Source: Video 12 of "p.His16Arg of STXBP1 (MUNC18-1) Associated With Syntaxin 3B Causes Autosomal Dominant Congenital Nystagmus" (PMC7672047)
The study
The authors found a variant (p.His16Arg) of human STXBP1/MUNC18-1, a protein involved in neurotransmitter release, in a family with congenital nystagmus. They test its function in Caenorhabditis elegans lacking UNC-18, the worm homolog, by putting human versions of the protein into the mutant worms.

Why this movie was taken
It is one of six locomotion recordings (Videos S8-13), one per strain. By listed order this should be a young adult unc-18(e81) worm carrying human MUNC18-1 with p.His16Arg under the snb-1 promoter; the file has no label, so the genotype is inferred from the order. One worm is filmed from above through a stereomicroscope on an NGM agar plate with an OP50 bacterial lawn, after 10-15 min to settle. Single greyscale transmitted-light panel; the construct's fluorescent tag is not imaged. The paper describes recordings of 1 min; the file has 600 frames. No clock or scale bar.

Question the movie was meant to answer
How does a worm of this strain move on the plate during the recording: how far, how fast and with what body posture?

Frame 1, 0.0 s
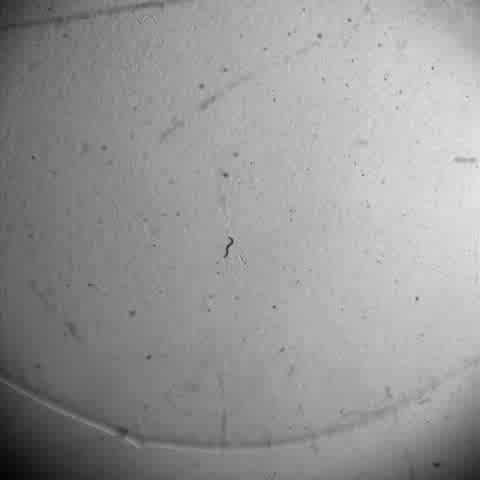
The animal here is a crawling worm whose movement reads out synaptic release. A *C. elegans* adult lies on its side and bends dorsoventrally: cholinergic motor neurons contract body-wall muscle on one side while GABAergic motor neurons relax the opposite side, and passing these bends along the body pushes the worm over the agar. Each contraction depends on vesicle fusion, for which UNC-18 binds the syntaxin UNC-64 and helps it assemble with synaptobrevin and SNAP-25. From other work, worms lacking UNC-18 are almost paralysed. This worm, judging by video order, carries human MUNC18-1 with p.His16Arg in its neurons, so the test is whether the variant protein supports enough transmitter release to drive locomotion.

At the start, the worm holds a shallow S, with alternating bends along its body. Muscles on opposite sides are therefore probably contracted in different regions, as in a crawling wave, rather than the body being straight and limp or tightly coiled. A still posture cannot show whether that wave is travelling, and head and tail are not distinguishable at this size. Faint wavy marks in the lawn beside it could be an earlier crawling track, but their origin is uncertain. The worm has open agar many body lengths across.

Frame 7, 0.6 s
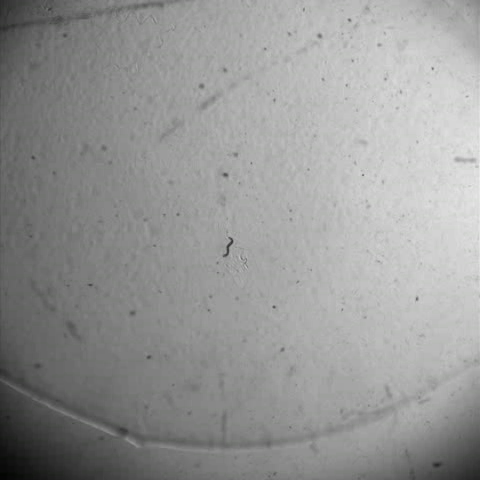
The worm's neuromuscular system is active: the lower end of its body deepens its bend to one side by roughly a body width, while the upper end and midbody hardly shift. Muscle on the inner side of that bend has probably shortened as the opposite side relaxed, which would require motor neurons still releasing transmitter. The worm has not clearly advanced, and a bend at one end could be a head swing, a tail adjustment or the start of a crawling wave. From other work, a wild-type adult on food would cover only about a tenth of a body length in this time, so the small displacement does not yet separate good rescue from poor.

As the image sharpens after a heavily compressed start, the marks beside the worm resolve into a tangle of curved grooves. That supports their being crawling tracks, probably left by repeated movement within this small patch, though who made them is unknown.

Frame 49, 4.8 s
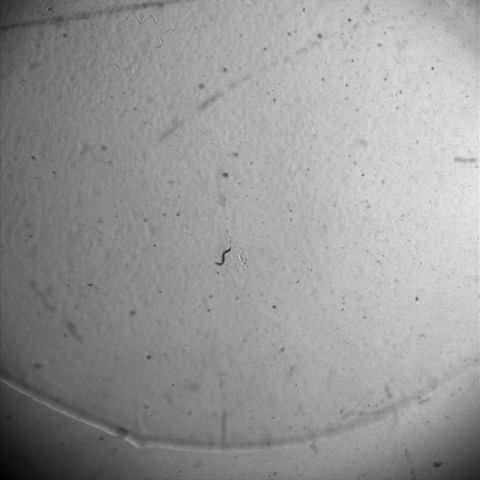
The worm is now crawling with its lower end leading, advancing a little under half a body length in about 4 s. That end swings to one side, across to the other and back, roughly one full bend cycle, and the trailing body slides through the bends already set up. A bend that stays nearly fixed on the agar while the worm passes through it is travelling backward along the body, the wave that gives thrust. Motor neurons are therefore probably still releasing enough acetylcholine and GABA to alternate the two muscle sides in sequence, unlike the near-paralysis reported without UNC-18.

The lower end is probably the head and this forward crawling, because the trailing end looks more tapered, though a reversal is not excluded. The bend at 0.6 s now looks like part of this wave. A wavy groove lies exposed where the rear body had been, which supports crawling as the source of the nearby marks. At roughly a tenth of a body length per second, the pace is unhurried and plausible for a worm on food.

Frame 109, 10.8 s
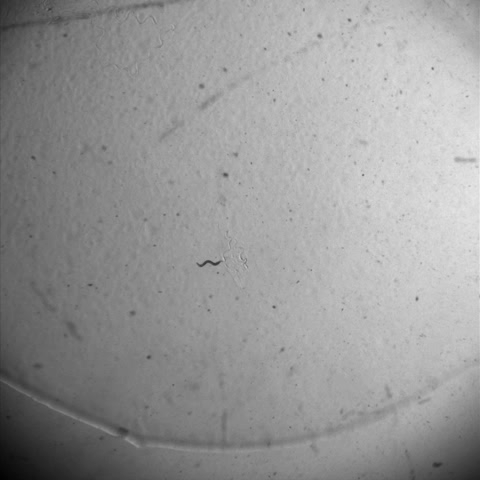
The worm keeps crawling in the same direction and turns its path: the leading end swings away from its old heading, and each part of the trailing body rounds the same corner. At about 7.8 s only the rear is still hooked at the bend, and by 10.8 s the whole body lies along the new heading, with roughly one and a half bend waves. From other work, head and neck motor neurons set such a turn by biasing the head's swings, and stretch-sensitive B-type motor neurons pass each bend backward. Transmitter release here is probably sufficient to keep dorsal and ventral muscle coordinated through a turn.

The worm covers roughly two thirds of a body length in 6 s, again about a tenth per second, without a visible pause or reversal. Reversals are usually brief, so this strengthens the forward-crawling reading. Its fresh groove joins the tangle it is now leaving, making it the likely author of at least some of those tracks.

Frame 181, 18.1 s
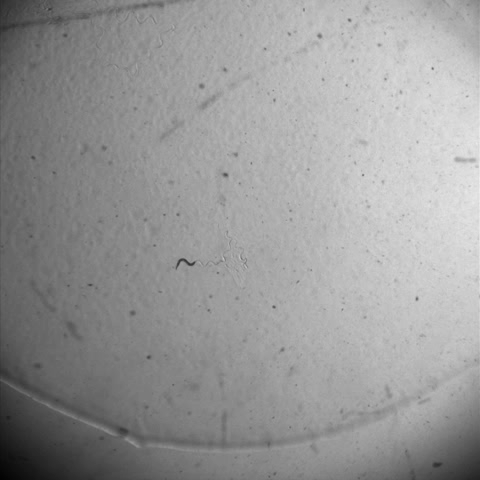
The worm's motor circuit sustains a steady run: the same end leads nearly straight out of the tangle, and the body slides about one body length along its path in 7 s, or roughly 0.15 per second, its fastest sustained crawling so far. The leading end alternates sides through about two cycles, and the body leaves a single groove with about two regular waves. Every segment therefore follows the head's path with little sideways slip, as expected when bends pass tailward in order and grip the agar. Such repetition needs motor neurons to keep releasing transmitter cycle after cycle, so the strain shows no obvious fatigue over this stretch.

Near 18 s the head swings further to one side than before, its tip pointing about 75° off the old heading against some 35-50° in the swings just before it, while the rear still follows that heading. The front bend itself is only slightly tighter than the preceding ones, so this is probably a head-steered turn beginning through biased swing direction rather than a jump in muscle contraction along the body. Without control strains, the run shows working release but not whether it is fully normal.

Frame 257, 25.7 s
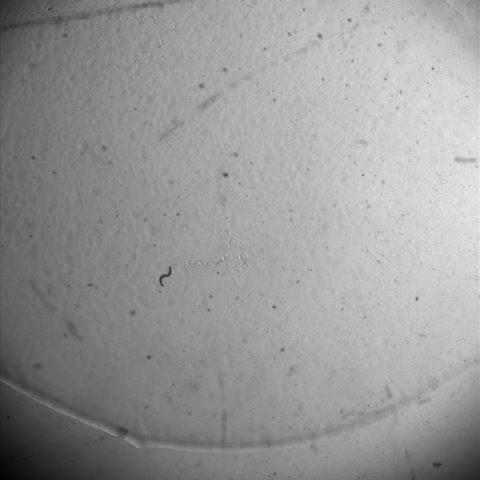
The worm completes the turn by biased steering during forward crawling, without reversing or folding into an omega turn. Its head swings away from the old heading near 18 s, back toward it at about 19 s, then repeats this, pointing furthest into the turn again near 21 and 25 s. So the swing seen at 18.1 s did not make the turn alone; the heading rotates by roughly 50° over about two swings. Head and neck motor circuits probably add a dorsal or ventral bias to an ongoing oscillation, while the body motor neurons keep relaying each bend tailward.

The swing repeats about every 4 s, and the worm advances about one body length along its path in 7.6 s, so its pace matches the straight run until roughly 25 s. In the last half second the body's slide drops almost to nothing, so forward drive is faltering as the interval ends. The body bends stay deep and orderly, and the tail leaves along the groove the body made. Release in this strain therefore supports steering and propulsion together, though a subtle deficit remains possible.

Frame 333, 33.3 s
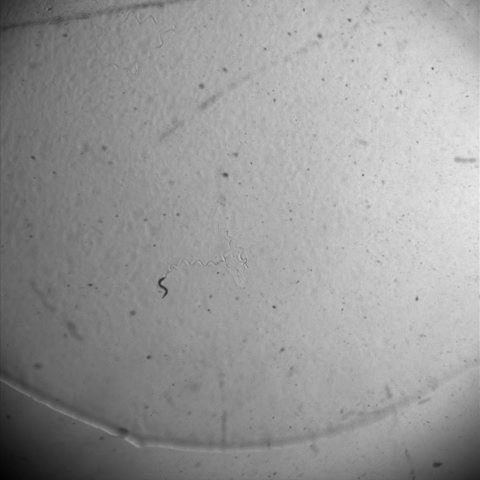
The worm nearly stalls and then resumes forward crawling, so its drive for propulsion dips rather than failing. From 25.7 to about 28 s the body hardly slides at all, while the head tip keeps changing direction and the front bend flattens. Head motor circuits therefore stay active while thrust is low. Thrust returns from about 28 s as the head curls strongly into the turn, reaching its deepest bend near 29.5 s; the head then swings to the other side by 33 s and the body deepens into a full S. The worm advances about 0.4 body length in the last 4 s, clearly recovered but at roughly three quarters of its pace before the stall.

In other recordings, fluctuations in the activity of AVB and the neurons active with it match changes in forward crawling speed (PMC6158224). A brief fall in that drive could explain this pause, as could contact with a small particle just ahead of the head. A release deficit in this strain is possible too, but prompt recovery argues against lasting exhaustion of synaptic vesicles. No backward crawling appears, and the heading rotates by about another 40° in the same direction, almost as much as in the previous turn.

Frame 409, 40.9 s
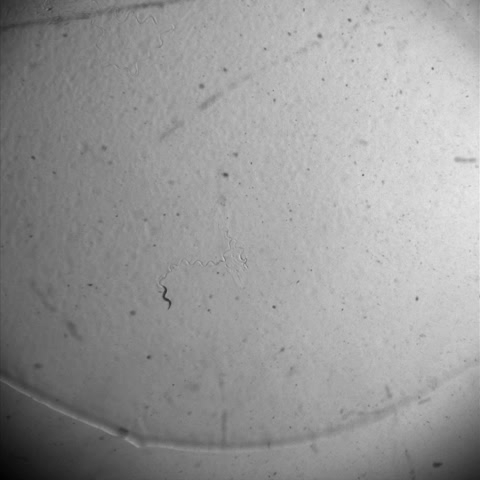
The worm stalls a second time, slips slightly backward, and then resumes forward crawling, covering only about half a body length in 7.6 s, clearly below its earlier pace. Its head bends to one side by 35.6 s and stays hooked until about 39 s. The body stops sliding by about 36 s, and from about 37 to 38.7 s it backs up by roughly a twentieth of a body length, so the tail re-enters the groove it had just left. The head then unbends, reaches forward and swings the other way by 40.9 s, as the body slides on and leaves its previous bend as an exposed groove.

Unlike the earlier pause, when the head kept moving, head swing and thrust now stop together, and the bends in the rear body shift a little headward. That suggests the forward circuit briefly lost drive and the backward circuit may have gained some, too little for a full reversal wave. Spontaneous hesitation while feeding could do this, as could the brief retreat that in other work accompanies about half of defecation cycles (PMC4657007), though nothing here shows defecation. The head is already past the small particle, so contact there is a less likely cause. Two stalls could also reflect limited release in this strain, but only comparison strains can tell. Motor neurons still hold about one and a half ordered bends, and the heading rotates slightly further in the same direction.

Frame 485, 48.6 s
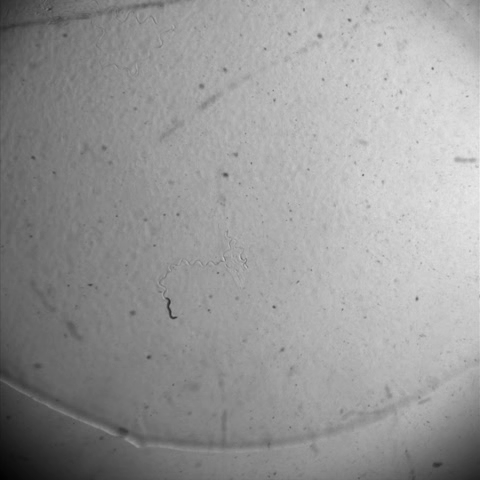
The worm crawls forward and then nearly stalls a third time, so its forward drive rises and falls, and each recovery has so far been incomplete. Until 44.3 s it advances about 0.4 body length, roughly three quarters of the pace of its straight run, and exposes fresh groove behind the tail. From then to 48.6 s the tail creeps forward by less than a tenth of a body length, and the body behind the head relaxes into shallower bends.

The head remains active, hooking sharply to one side by 48.6 s, almost at right angles to the body. As in the first slowing, head motor neurons are probably still driving strong muscle contraction while the body circuit generates little thrust. The three slowings come roughly 10 s apart, each after a recovery. Repeated recovery argues against simple, progressive transmitter depletion and fits a fluctuating forward command, perhaps in a worm shifting toward slower movement on food. An impaired ability to sustain body-wall drive remains possible in this strain, because the worm has not regained its best pace. The hook points the same way as the recent turning, so another turn may be starting; the worm does not back up this time.

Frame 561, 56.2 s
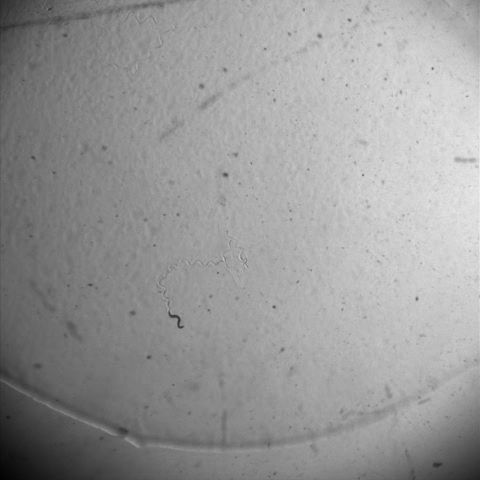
The worm recovers from its third slowing and turns by steering forward, with no reversal. The body barely moves until about 50 s, then the head leaves its hook, swings to the opposite side by 53.7 s and returns to the first side by 56.2 s. That cycle takes about 7 s, against 4 s in the earlier turn, so the head oscillator probably slowed with the pause.

The sharp hook at 48.6 s now lies in the rear body: the worm has slid through it, so motor neurons relayed a strong head bend almost to the tail. The tail advances about 0.6 body length, mostly in the second half, and the heading rotates roughly 30° further the same way, in a deep S.

Summing the intervals, the worm has covered about five body lengths in 56 s. Release in this strain, if it is p.His16Arg, supports sustained, steerable crawling, unlike the near-paralysis known without UNC-18. Whether slow dwelling or a partial deficit sets the pace needs the wild-type MUNC18-1 strain.

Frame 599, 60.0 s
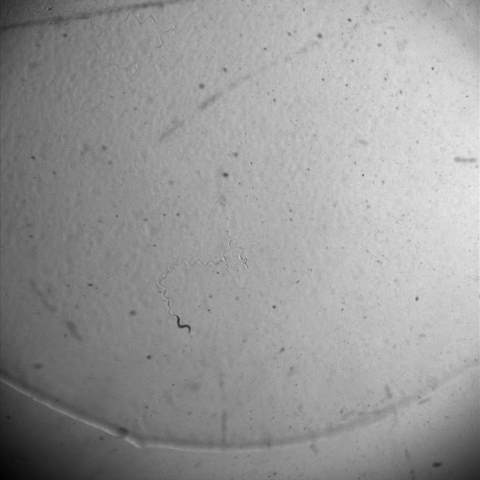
The worm ends the recording crawling forward at a moderate pace, so its third slowing was also temporary. It advances about a third of a body length in under 4 s, a little under a tenth per second, and leaves a newly exposed bend in the groove. That is about two thirds of its pace in the straight run. The head comes out of its sideways hook, reaches forward until about 58 s, then bends to the opposite side by 60.0 s. This looks like roughly half a swing cycle, so the head rhythm may still be slower than during the earlier turn. The body keeps deep, ordered bends, which suggests motor neurons are still coupling head swings to tailward propagation.

Over the minute, the worm covers between five and a half and six body lengths of path. It first turns one way by roughly 70° in about 10 s, runs straight, and from about 18 s curves the opposite way until its heading has rotated by well over 90°, with only one slight backward slip, near 38 s. Persistent steering on one side probably produces this later arc. If this is the p.His16Arg strain, the variant supports locomotion; equivalence to wild-type MUNC18-1 cannot be judged from one worm.

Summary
The worm crawls by releasing acetylcholine and GABA in alternation onto dorsal and ventral body-wall muscle, while bends started at the head pass tailward and push against the agar. UNC-18, here probably replaced by human MUNC18-1, is needed for the vesicle fusion behind that release. From 0.6 to 10.8 s the worm leaves a tangle of older tracks and turns once. From about 11 to 25 s it crawls steadily at roughly 0.15 body lengths per second, first nearly straight, then from 18 s turning the opposite way by steering, with a head swing about every 4 s. Three slowings follow, around 25–28, 36–39 and 44–51 s. The first two are almost complete stops, and in the second the worm slips back by about a twentieth of a body length. Each ends in renewed crawling, but at about two thirds to three quarters of the earlier pace, and the head rhythm is slower. Release was probably sufficient for coordinated forward movement, though not for an unbroken pace.

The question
The movie answers the question clearly in body lengths for this worm, but only partly for the strain. The worm follows between five and a half and six body lengths of path and ends a little over three from its start (0.0 versus 60.0 s). Its mean pace is just under 0.1 body length per second: about 0.13 before 25 s and 0.07 after, with one slight backward slip and no full reversal. It holds about one and a half ordered bends (10.8 s), a deeper S while turning (25.7, 60.0 s) and shallow bends when nearly stalled (48.6 s). Without a scale bar, absolute speed is unknown. Among the study's other five recordings, measured by the body centre, one worm barely moves (about 0.04 per second) and four crawl at about 0.16–0.29, against 0.08 here. That places this worm between near-paralysis and the faster worms, but with one worm each and genotypes inferred from file order, it cannot show how fully p.His16Arg rescues.

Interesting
1. The worm curves to one side from about 18 s onward, rotating its heading by over 90° after an earlier opposite turn. This could be persistent dorsal or ventral bias in head motor output, or chance. The arc is certain, the cause is not. Score turning direction against vulval side in many worms of each strain.

2. Thrust falls about every 10 s after 25 s, while the head keeps moving or stays strongly bent, and mean pace halves. Head circuits may stay active as forward command drive drops, or body neuromuscular release may be marginal. I am sure of the slowings; three events do not prove a rhythm. Image AVB, whose activity group tracks forward speed in other work (PMC6158224), and motor-neuron calcium during slowings, on and off food, and compare wild-type rescue.

3. The worm starts beside tangled grooves, then leaves on one long path. It may have switched from dwelling, the slow, often-reorienting state, to roaming (PMC10752585), but it slows again after 25 s, and the tangle may simply mark where it settled after transfer. Who made the older tracks is uncertain. Film single worms for an hour on fresh lawns, and compare state durations between strains.

